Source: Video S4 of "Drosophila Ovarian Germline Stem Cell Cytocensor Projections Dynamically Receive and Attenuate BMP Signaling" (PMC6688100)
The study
The authors ask how germline stem cells in the fly ovary receive and regulate the BMP (Dpp) signal from their niche. They combine RNA-seq, genetic manipulation and live imaging of the germ cell cytoskeleton. The stem cells sit at the anterior tip of the germarium, touching somatic niche cells called cap cells; their daughters leave the niche and differentiate into cystoblasts and then cysts.

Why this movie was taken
It is part of the basic description of the actin cytoskeleton in living early germ cells, with no drug or knockdown. Ovarioles from adult females were imaged ex vivo by confocal microscopy. LifeAct.GFP (greyscale), which labels F-actin, is expressed only in the germline, so the somatic niche cells are unlabelled. Single panel, maximum projection over 1.5 µm in depth. The printed clock is min:s, from 00:00 to 98:00, about 42 s per frame. Scale bar 5 µm.

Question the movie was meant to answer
How is F-actin distributed in the early germ cells, and do its distribution and the outline of the cells change over time, particularly where stem cells face the niche?

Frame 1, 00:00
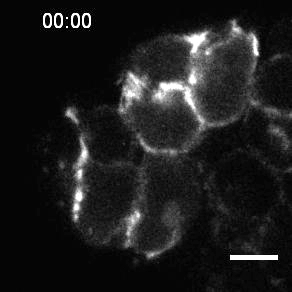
The tip of a fly germarium houses germline stem cells, which normally adhere to cap cells through E-cadherin junctions and receive Dpp there. That short-range signal represses the differentiation gene *bam*; a daughter that leaves the niche loses the signal and becomes a cystoblast. Cortical F-actin supports cell shape, adhesion and any protrusions toward the niche, so this unperturbed recording asks how steady that actin is. Because LifeAct.GFP is germline-only, the cap cells are invisible, and probably occupy the dark space beside the beaded, actin-rich face at the outer left edge of the cluster.

At the start, the germ cells, each roughly 7 µm across, hold their F-actin in a polarized cortex, with little in the cytoplasm. Thin actin outlines most of each cell, but dense patches occupy selected outer faces, corners and contacts. The left-hand face carries a nearly continuous actin band that tapers into a short extension at one end, possibly a niche-directed protrusion. The upper cells concentrate actin in ragged outer patches and along a shared boundary, where two germline cortices may add their signal. Cells farther from this presumed niche side have fainter cortices, though focal depth or uneven expression could contribute. One frame cannot show whether these patches are stable.

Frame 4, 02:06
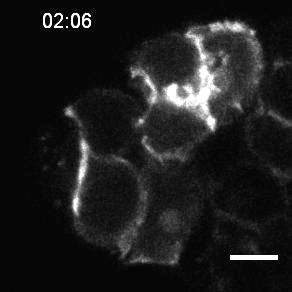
The germ cells run two actin regimes side by side: a persistent band on the presumed niche face and rapidly remodelled cortex elsewhere. The band and its tapered extension keep their place for two minutes while the beads blend into a smoother line, as expected if a lasting adhesion to cap cells anchors actin that still turns over, though the junction itself is unlabelled.

Between the upper cells, actin first strengthens along the shared boundary by 00:42, then breaks into clumps and loops by 01:24; by 02:06 a thick, branched accumulation includes a ring about 2 µm wide. This speed fits Arp2/3-driven ruffling, and the ring could be a protrusion or membrane fold cut across. Their outer edge toward the niche bends inward, perhaps around an unlabelled somatic cell, while the upper-right cell spreads actin along its free edge. The lowest cell flattens its outer edge and holds a faint round body nearly 2 µm wide, possibly a spectrosome, although Lifeact does not mark the related fusome in cysts (PMC11058685). Slight focal drift may contribute, but the steady band argues against it explaining everything.

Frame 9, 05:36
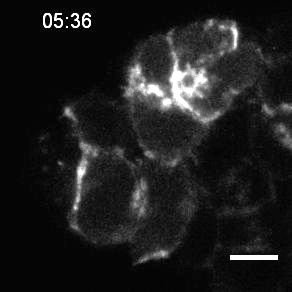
The germ cells keep remodelling their internal contacts while the presumed niche-facing band and its extension hold position, reinforcing the contrast between the two actin regimes. Two rings now need separating. The one seen at 02:06 opens into an arc and collapses into clumps by 04:54. A second forms by 02:48 just inside the upper-right cell, against the shared boundary, and persists, with a lumen about 1 µm wide and short spikes around it by 05:36. That persistence makes a passing ruffle less likely; the ring could be a neighbour's protrusion cut across, an actin-coated vesicle or a ring canal between sister cells, since Lifeact marks ring canals as well as the cortex (PMC11058685).

Between the two lowest cells, a small actin spot grows steadily from about 03:30 into a patch roughly 4 µm long, suggesting local assembly or contact expansion. Above them, the middle cell's lower edge flattens, then rounds downward. The actin line crossing the upper-right cell at 05:36 is probably a fold or an overlapping cell; nothing here shows cytokinesis.

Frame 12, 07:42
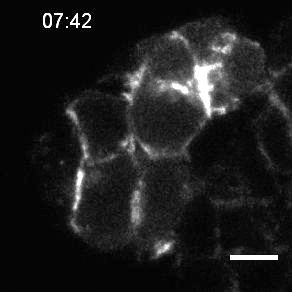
The upper germ cells abruptly reorganize a long-lived actin structure while the presumed niche face stays steady. The persistent ring sharpens at 07:00, when an actin strand links it to the outer edge. That strand, traceable since 05:36, now looks more like a boundary between two overlapping cells than a fold. By 07:42 the ring is a faint remnant, the strand is reduced to a small loop near the outer edge, and a dense wedge about 5 µm long lines the shared contact. A protrusion collapsing into a ruffling contact would fit, but a ring canal tipping edge-on or leaving the thin slab would look the same, and some focal shift is likely.

The tapered extension noted at 00:00 now looks like the outer cortex of a separate, dimmer germ cell, because its outline closes above the banded cell. At least two germ cells may therefore share the presumed niche face. A faint patch also brightens just behind the band, below the cross-boundary, from about 06:18. Between the lowest cells, the contact patch weakens by 07:00 and then reforms as a narrower band, so its growth was not one-way.

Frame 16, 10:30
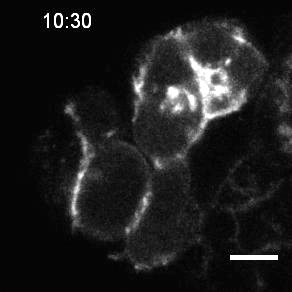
The germ cells shift against one another while their actin-rich contacts reorganize, and the presumed niche face keeps its band. The banded cell rounds up and extends roughly 2 µm along that face, as its dimmer neighbour shrinks in profile, and a narrow gap opens between it and the middle cell by 09:06. Its contact with the lowest cell tilts but stays actin-rich, consistent with retained adhesion there. Neighbouring outlines also change, so tissue movement or a focal shift probably contributes.

Between the upper and middle cells, the actin plaque thickens, spreads into a band by 09:06, then breaks into clumps at 09:48. The two profiles now read as one elongated outline; a contact tilting out of plane is likelier than fusion.

The ring I called a remnant at 07:42 reappears beside the wedge by 08:24, blurs, and is clear again at 10:30 with a second loop below. Its recurrence weakens my collapse explanation: a folded contact, interlocking protrusions or a lasting internal body all remain possible.

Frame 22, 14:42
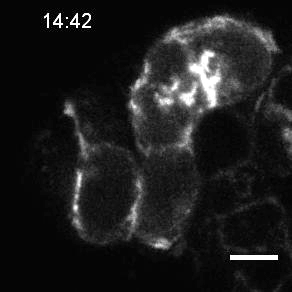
The upper germ cells keep actin assembly concentrated at their contacts while redistributing cortical actin between their free edges. Their shared boundary stays recognizable to 14:00, with a dense plaque at its inner end, but the structures flanking it change shape within a frame or two: the right-hand ring blurs, fans into spikes at 12:36 and is ring-like again by 14:00, while the left-hand clumps form a ring, open, then fragment. At 12:36 those clumps send strands almost to the outer cortex, supporting a tilted, folded contact over fusion. Repeated rebuilding in place suggests local, probably branched, nucleation. The upper-right cell meanwhile thickens its outer cortex as its inner-edge band disappears.

The lowest cell gathers actin at its far end from 12:36, and that end then flattens and shortens by about 2 µm; cortical contraction is possible, but so is tilt. The presumed niche-facing band persists, though a break from its extension from about 13:18, beside a visible cross-boundary, strengthens the two-cell reading.

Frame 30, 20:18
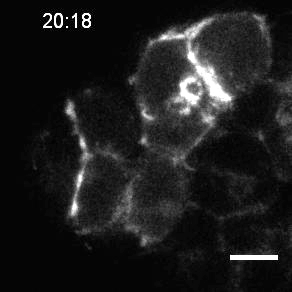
The upper germ cells draw their scattered contact actin into more defined structures. By 15:24 the boundary with the upper-right cell runs cleanly to the outer edge, and its inner half stays heavily coated. The upper/middle outline then gains a thick, nearly continuous cortex from 16:48 to 18:12, which thins and turns angular by 19:36. This could be a transient rise in cortical actin like the waves reported in later cysts (PMC7941016), although focal shift could mimic it. Inside, branched clumps curl into a loop by 18:12 and a ring about 2 µm wide by 20:18, in keeping with repeated branched assembly. No cleft divides this outline here, but a companion movie with the same clock, apparently another depth of this germarium, shows a cell boundary crossing the same region at 20:18. A tilted contact is therefore likelier than one cell with an internal structure.

At the presumed niche, both cells now show strong outer-face actin, meeting at an inward kink beside their cross-boundary. That supports the two-cell reading and would fit a rounded cap cell pressing against them. The lowest contact broadens into diffuse mesh after 18:12, probably by tilting.

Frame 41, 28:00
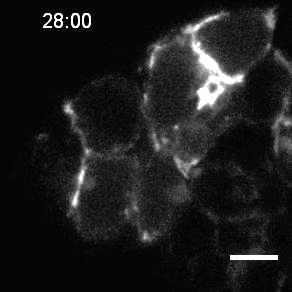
The upper germ cells gather their scattered actin onto the shared contact while the presumed niche face keeps its band. The 2 µm ring opens, reappears at 23:06, then breaks into clumps and loops along the boundary. By 28:00 a compact, angular mass with a roughly 1 µm hole joins the contact's inner end. This anchoring favours a folded contact, protrusion or ring canal at the boundary over a free vesicle.

The middle profile narrows downward from 23:48 into a tapered tail, while its crossing clumps disappear. At the companion depth an actin-rich arch separates a second cell lying beneath it from 23:06 to 25:12, so the tail is probably that overlapping cell's edge rather than one elongated cell. Fine processes project from its outer notch at 23:06–23:48, and spikes from the upper-right cell's free corner; both look like brief filopodia.

The lowest contact sharpens by 21:42 and fades after 25:12, again reversibly. Beside the stable niche kink, the dimmer cell shows a rounded outline by 28:00, strengthening the two-cell reading. A faint body near the band could be a spectrosome, but is unidentified.

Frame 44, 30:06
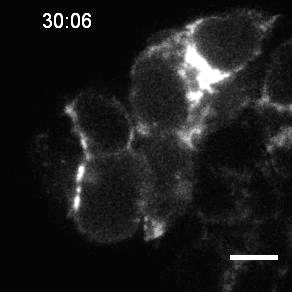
One germ cell appears to slip from beneath the middle cell, while the presumed niche-facing cells keep their anchored outer faces. The tapered lower edge of the middle profile climbs roughly 4 µm, mostly by 29:24, leaving a Y-shaped actin patch near the base, and its outer side swells toward the dimmer niche cell, narrowing the gap between them. The lowest cell's profile extends into the vacated space. At the companion depth, a rounded cell shifts away from the niche over the same minutes and the lowest cell grows upward beside it, so cells changing places fits better than contraction or detachment of a single tail; tissue tilt may add to it. The rounded profile now stands apart from actin-rich material on its inner flank, as expected for two cells.

On the shared contact, the small hole opens by 28:42; by 30:06 a thickened wedge and clumps surround a larger space, again favouring a structure anchored there. The niche band holds position but breaks into beads, suggesting local turnover on a stable face. The lowest cell's far tip gathers actin into a patch about 2 µm wide, possibly a small protrusion.

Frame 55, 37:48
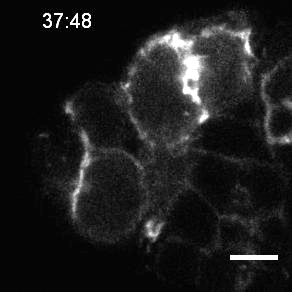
The upper germ cells rearrange around their shared contact, which stays the main site of actin accumulation. By 31:30 a rounded lobe outlined by cortex, about 4 µm across, lies beneath the upper-right cell, then it shrinks and is gone by 33:36. At the companion depth a whole rounded cell sits there throughout, so the lobe is probably that neighbour's edge passing through this slab rather than a broad protrusion. The middle cell's lower edge meanwhile tightens into a straight actin band, then loosens and bulges downward. After 35:00 the upper-right cell withdraws its pointed end by roughly 3 µm and spreads down the contact, whose dense actin becomes a near-vertical plaque with a 1 µm hole. Cortical contraction fits, though newly visible neighbouring outlines imply some focal shift.

The lowest cell's tip patch sends out thin spikes by 32:54, collapses by 35:00, then forms a loop, supporting the protrusion I suspected at 30:06. On the presumed niche face, the beads merge back into a continuous band along an unmoved edge, consistent with turnover on a stable adhesion.

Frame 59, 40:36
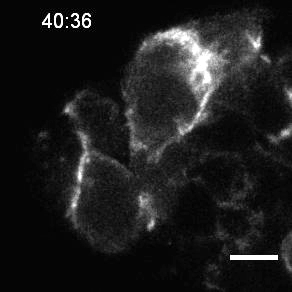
The middle germ cell builds a smooth cortical band along its inner flank while the contact above it keeps its dense actin mass. The short bright end seen at 37:48 lengthens by 39:12 into a curved band, continuous with the mass by 39:54 and about 6 µm long. It borders dark space where the upper-right cell's profile has receded, so it is probably the middle cell's own cortex, perhaps facing an unlabelled somatic cell. Much of the upper-right cell fades to haze as other neighbours blur, so focal shift or tilt is likelier than actin loss.

The ring at the contact opens sideways at 38:30–39:12, then closes around the same roughly 1 µm space, favouring a lasting fold or protrusion over complete disassembly and rebuilding.

The banded cell changes from round to teardrop-shaped after 39:12, yet its presumed niche face stays anchored. The neighbouring loop compacts, then spreads along this cell's inner flank by 39:54 before splitting into patches. I had assigned it to the lowest cell's tip, but it may lie on the contact between these two cells.

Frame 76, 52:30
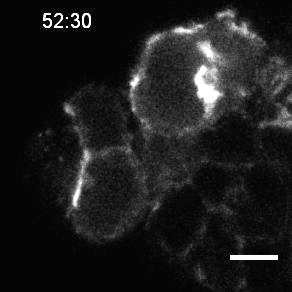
The upper germ cells keep a lasting actin body on their shared contact while the middle cell rounds up beside it. The mass stays in place throughout, its roughly 1 µm hole usually visible: it opens to one side at 46:12 and is enclosed again by 50:24. Around it, the contact's actin comes and goes, and at 46:12 the two cortices diverge above it, supporting two cells. I should therefore widen my fold-or-protrusion reading: an intercellular bridge, or ring canal, is at least as plausible, because Lifeact marks ring canals but not the fusome (PMC11058685). A marker is needed to test this.

The middle cell puts out a short spike from its base at 44:06 and loses its pointed base between 44:48 and 46:12, as its cortex becomes nearly continuous, then thins and turns patchy. This order fits a transient rise in cortical tension, though tilt could contribute. The upper-right cell regains a clear profile, supporting focal shift earlier, and ruffles its outer edge from 48:18.

The banded cell smooths its beads into a straight, dense actin line on the presumed niche face, while the patch on its inner flank disperses, apart from a brief streak at 50:24. Actin polarity toward the niche thus outlasts remodelling elsewhere.

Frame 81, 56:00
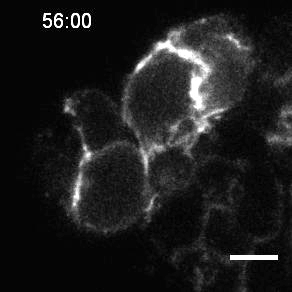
The upper germ cells reorganize their shared contact into a continuous actin-lined boundary as they shift against one another. The mass flattens into a zigzag at 53:12, re-forms a ring by 54:36, opens toward the upper-right cell, then becomes a plaque without a hole by 56:00. The zigzag suits a folded contact, but a ring canal tipped edge-on would also lose its hole and come back in the same place, so the intercellular bridge I proposed at 52:30 stays open. Above it, clumps merge into a thick band reaching the outer edge by 55:18, and the upper-right cell now overlaps the middle cell's shoulder, making two cells clear.

The middle cell's outer flank sends short spikes toward the dimmer niche cell at 53:54; they are largely gone by 55:18, like brief filopodia. Its base then tapers onto the banded cell, where actin strengthens along their apparent contact, perhaps through new adhesion, as small loops appear nearby. The banded cell rounds, yet its presumed niche-facing band holds position, becoming slightly beaded.

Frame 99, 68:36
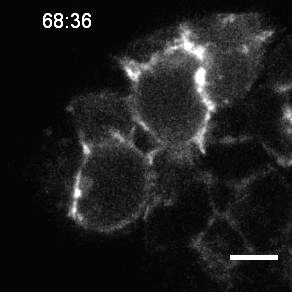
The upper germ cells turn a ring-bearing, actin-rich contact into a cleaner boundary while the presumed niche-facing band stays anchored. The ring is closed again at 56:42, opens by 60:12 and becomes an oblique bar by 61:36, roughly 2–3 µm long and 1 µm thick, when the two cells share a smooth oval outline. It then zigzags, compacts and becomes a nearly continuous wall by 68:36. A fold pulled flat would do this, and so would a ring canal of that diameter turning edge-on; either way the wall supports two cells.

Their outer cortex becomes less stable: a small corner spike present from 58:06 grows into a branched protrusion by 66:30, and the smooth edge turns ragged, probably through renewed branched assembly. The middle cell's tapered base withdraws by 60:12, so the adhesion I proposed at 56:00 was brief; actin later outlines a roughly 2 µm space between it and the two niche-facing cells.

The niche band thins and beads without moving, and actin fades along the dimmer cell's outer face. Beside the band, a faint round body sharpens from 64:24. Its place is that of a spectrosome, but Lifeact misses the related fusome (PMC11058685), so it stays unidentified.

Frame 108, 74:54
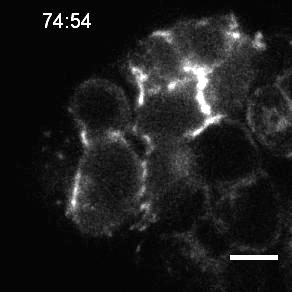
The presumed niche-facing cells raise short-lived protrusions along their mutual contact while keeping their outer faces anchored. Where the banded cell meets the dimmer one, actin spikes up to about 2 µm long stand up at 69:18–70:42, flatten into a smooth line at 71:24, rise again at 72:06–72:48 and are gone by 73:30, like brief filopodia or ruffles. The dimmer cell then shows a smooth, round outline about 6 µm wide by 74:12, firmly supporting two cells, though deeper outlines also change, so focus or tissue shifted. The banded cell lengthens and gathers patchy actin on its inner flank; the faint body beside its niche band blurs after 74:12.

The upper cells' shared wall breaks into segments at 70:00, zigzags at 71:24 and straightens again by 72:48. The middle cell's base tightens into a smooth actin arc at 71:24, then keeps a dense band along its inner-lower edge. From 72:48 its outer edge gives way to a ragged corner, and by 74:12 a patchy actin line crosses about 4 µm below its former top. A neighbour probably slid or tilted over it: I see no paired furrows, and the companion depth shows one undivided cell there, arguing against cytokinesis.

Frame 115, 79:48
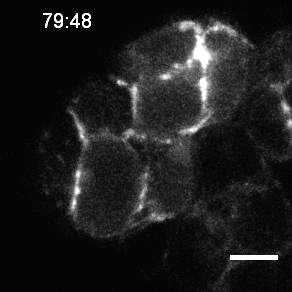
The upper germ cells repack around a three-way junction while the niche-facing cells hold their anchored faces. A small rounded profile at the outer edge narrows between two actin strands from 76:18 and is gone by 79:48, when its flanking cells meet at a notch above a dense actin mass. A retracting lobe fits, and so does a neighbour sliding out of focus. The patchy line above the middle cell breaks into a clump, fades by 77:00, then returns as a strand from that junction. This favours a ruffled boundary between overlapping cells over cytokinesis, and no paired furrows appear. At the middle cell's outer corner, a V of actin resolves by 78:24 into a strand reaching over the dimmer niche cell, then shortens, like a brief protrusion.

The dimmer niche cell regains actin along its outer face, where the bright stretch grows from about 2.5 to over 3 µm after fading earlier. This could be renewed assembly or the face coming back into the slab, and need not mean a larger cap cell contact. The banded cell's inner-flank actin disperses by 77:00 and returns by 79:48, yet its niche band persists, with the faint body again visible beside it.

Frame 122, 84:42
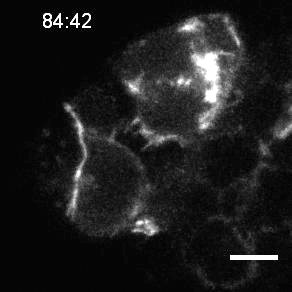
The middle germ cell lets go of its neighbour while the banded niche cell sends out, then withdraws, a process beside its anchored face. From 81:12 the banded cell's shoulder draws up into a tapered, actin-lined process about 3–4 µm long, running alongside the dimmer cell's outer face; it splits into fine strands by 82:36 and is largely gone by 84:00. Such transient actin projections are known from these stem cells and their daughters (PMC7941016).

The middle cell's smooth cortex meets the banded cell around a small loop at 81:12; by 82:36 a gap opens, a curved process about 3 µm long reaches from its corner, and the base then turns ragged with short spikes. Retraction fibres or renewed protrusion both fit. The lowest cell fades meanwhile, so focal shift contributes, and a compact, looped actin patch is left near its former contact with the banded cell.

On the upper contact, actin concentrates into a compact mass, then spreads from 83:18 into a plaque about 5 µm long. The crossing line fades and returns as beads, further supporting a cell boundary over cytokinesis.

Actin again lines the dimmer cell's whole outer face, roughly 5 µm, down to the persistent kink, recovering the early pattern.

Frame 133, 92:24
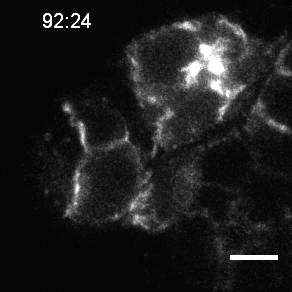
The germ cells expose two clearer cell-cell walls while actin at the upper contacts fragments. The crossing line spans the upper profile by 86:06, gains dense actin at its outer end by 87:30, then fades and partly returns. With no closing furrow seen, it is best read as a wall between the middle cell and a separate upper cell; my two-cell account should become three, with the upper-right cell meeting them at the actin mass. That mass thins into a zigzag by 89:36, then splits into clumps. The middle cell's base tightens into a smooth arc by 91:00, lost by 92:24, another brief cortical episode unless tilt hid it.

In the dark space beyond the niche kink, a streak about 1 µm long and nearly 3 µm from the band brightens from 88:54, peaks at 90:18 and fades by 92:24. At the companion depth the banded cell's niche face bulges to just this point, so the streak is probably the tip of a niche-directed process cut across.

The looped patch spreads into a 5 µm contact band as the lowest cell regains its profile, so focus or tissue shift contributes. At 92:24 a sharp 4 µm wall separates the banded and dimmer cells, with a gap at the kink between their still-anchored niche bands, supporting separate attachments.

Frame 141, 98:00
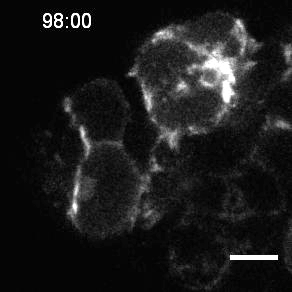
The niche-facing germ cells end the recording as they began, with stable actin on their outer faces, while the upper cells rebuild actin at their contact. The clumps join into an arch by 93:06 and form a ring with a roughly 1 µm lumen by 94:30. It frays by 97:18 but is still there at 98:00, favouring a lasting structure at this site, whether fold, protrusion or ring canal.

The middle cell pulls up its tapered base and rounds, leaving a short process and spikes, while a wall sharpens between it and the upper-right cell. The crossing line does not return, so my three-cell correction at 92:24 is doubtful; it could have been a ruffle or tilted contact.

The banded cell's inner-flank actin extends, loops and then fades. The faint body beside its niche band is clear again, about 2 µm wide and where it has been seen on and off since the first ten minutes. That is where a stem cell keeps its spectrosome (PMC8489027), though Lifeact is a poor marker for it. Across 98 minutes, this actin polarity outlasts nearby remodelling, probably through sustained cap cell adhesion.

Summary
Germline stem cells depend on a short-range Dpp signal and cadherin adhesion at cap cells, so the niche face must hold while the rest of the cortex remodels. On the presumed niche face, two adjoining germ cells kept F-actin along their outer cortices from 00:00 to 98:00. The banded cell's actin beaded, for example at 30:06, and merged again by 37:48, while its edge wandered only about 0.2 µm, as expected if filaments turn over on a lasting adhesion. Rac, an actin regulator, is known to be activated at this interface (PMC3389017). The dimmer cell's face was less constant: its actin fell by about half by 68:36 and recovered by 84:42.

Elsewhere, cells rebuilt their contacts within minutes: plaques, rings and clumps replaced one another at 02:06, 14:42, 37:48, 74:54 and 98:00. Several large outline changes, notably the tapered tail and lobe at 23:48–33:36, look like overlapping cells moving past one another, because a companion movie with the same clock and matching shifts, apparently another depth of this germarium, shows whole cells there. Branched assembly and contraction probably contribute. I confirmed no cytokinesis.

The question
The movie answers this partly. F-actin is cortical and uneven, concentrated on selected outer faces and germ cell contacts, with little in the cytoplasm (00:00, 37:48). It changes within one or two frames at the upper contacts, and outlines change too, though a 1.5 µm projection cannot fully separate reshaping from cells sliding through the slab. Facing the presumed niche, actin is enriched and persistent (00:00, 14:42, 37:48, 74:54, 98:00). I saw no clear, repeated protrusions from the middle of the band in this slab, but the same cells are not quiet: short spikes rose from their mutual contact at 69:18–72:48, and the banded cell extended a 3–4 µm process beside the dimmer cell at 81:12–83:18. At the companion depth the niche face bulges more than 1 µm further out and bears short spikes, so this plane alone understates protrusion. Dynamic actin projections are reported for these cells (PMC7941016). Cap cells, adhesions and BMP signalling are unlabelled, so niche contact and function remain inferred.

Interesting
1. A streak about 1 µm long lit up in the dark niche space at 88:54–91:42, at the outer limit of the niche face seen at the companion depth. It is probably the tip of a stem cell projection cut across. Fainter specks that stay in place (00:00, 37:48, 98:00) have no counterpart there and may be background. Confidence is moderate for the streak, low for the specks. Test with a germline membrane marker, labelled cap cells and fast, thin z-stacks.

2. A faint body about 2 µm wide sits beside the niche band, seen on and off from 06:18 to 98:00; a similar one lies inside the lowest cell (02:06), away from the niche. Spectrosomes are plausible, and the first has the expected anterior position (PMC8489027), but Lifeact does not mark the fusome (PMC11058685). Confidence is low to moderate. Test with α-spectrin or Hts labelling and a BMP reporter such as Dad-lacZ.

3. An actin ring with a roughly 1 µm lumen recurs at the upper contact (37:48, 56:42, 94:30–98:00) and alternates with a bar 2–3 µm long (61:36). It could be a ring canal seen face-on and edge-on, which would make the upper cells a cyst; a folded contact or interlocking protrusion also fits. The recurrence is clear; its identity is not. Test with two-colour mosaic membranes, fusome and ring canal markers, and Arp2/3 inhibition.

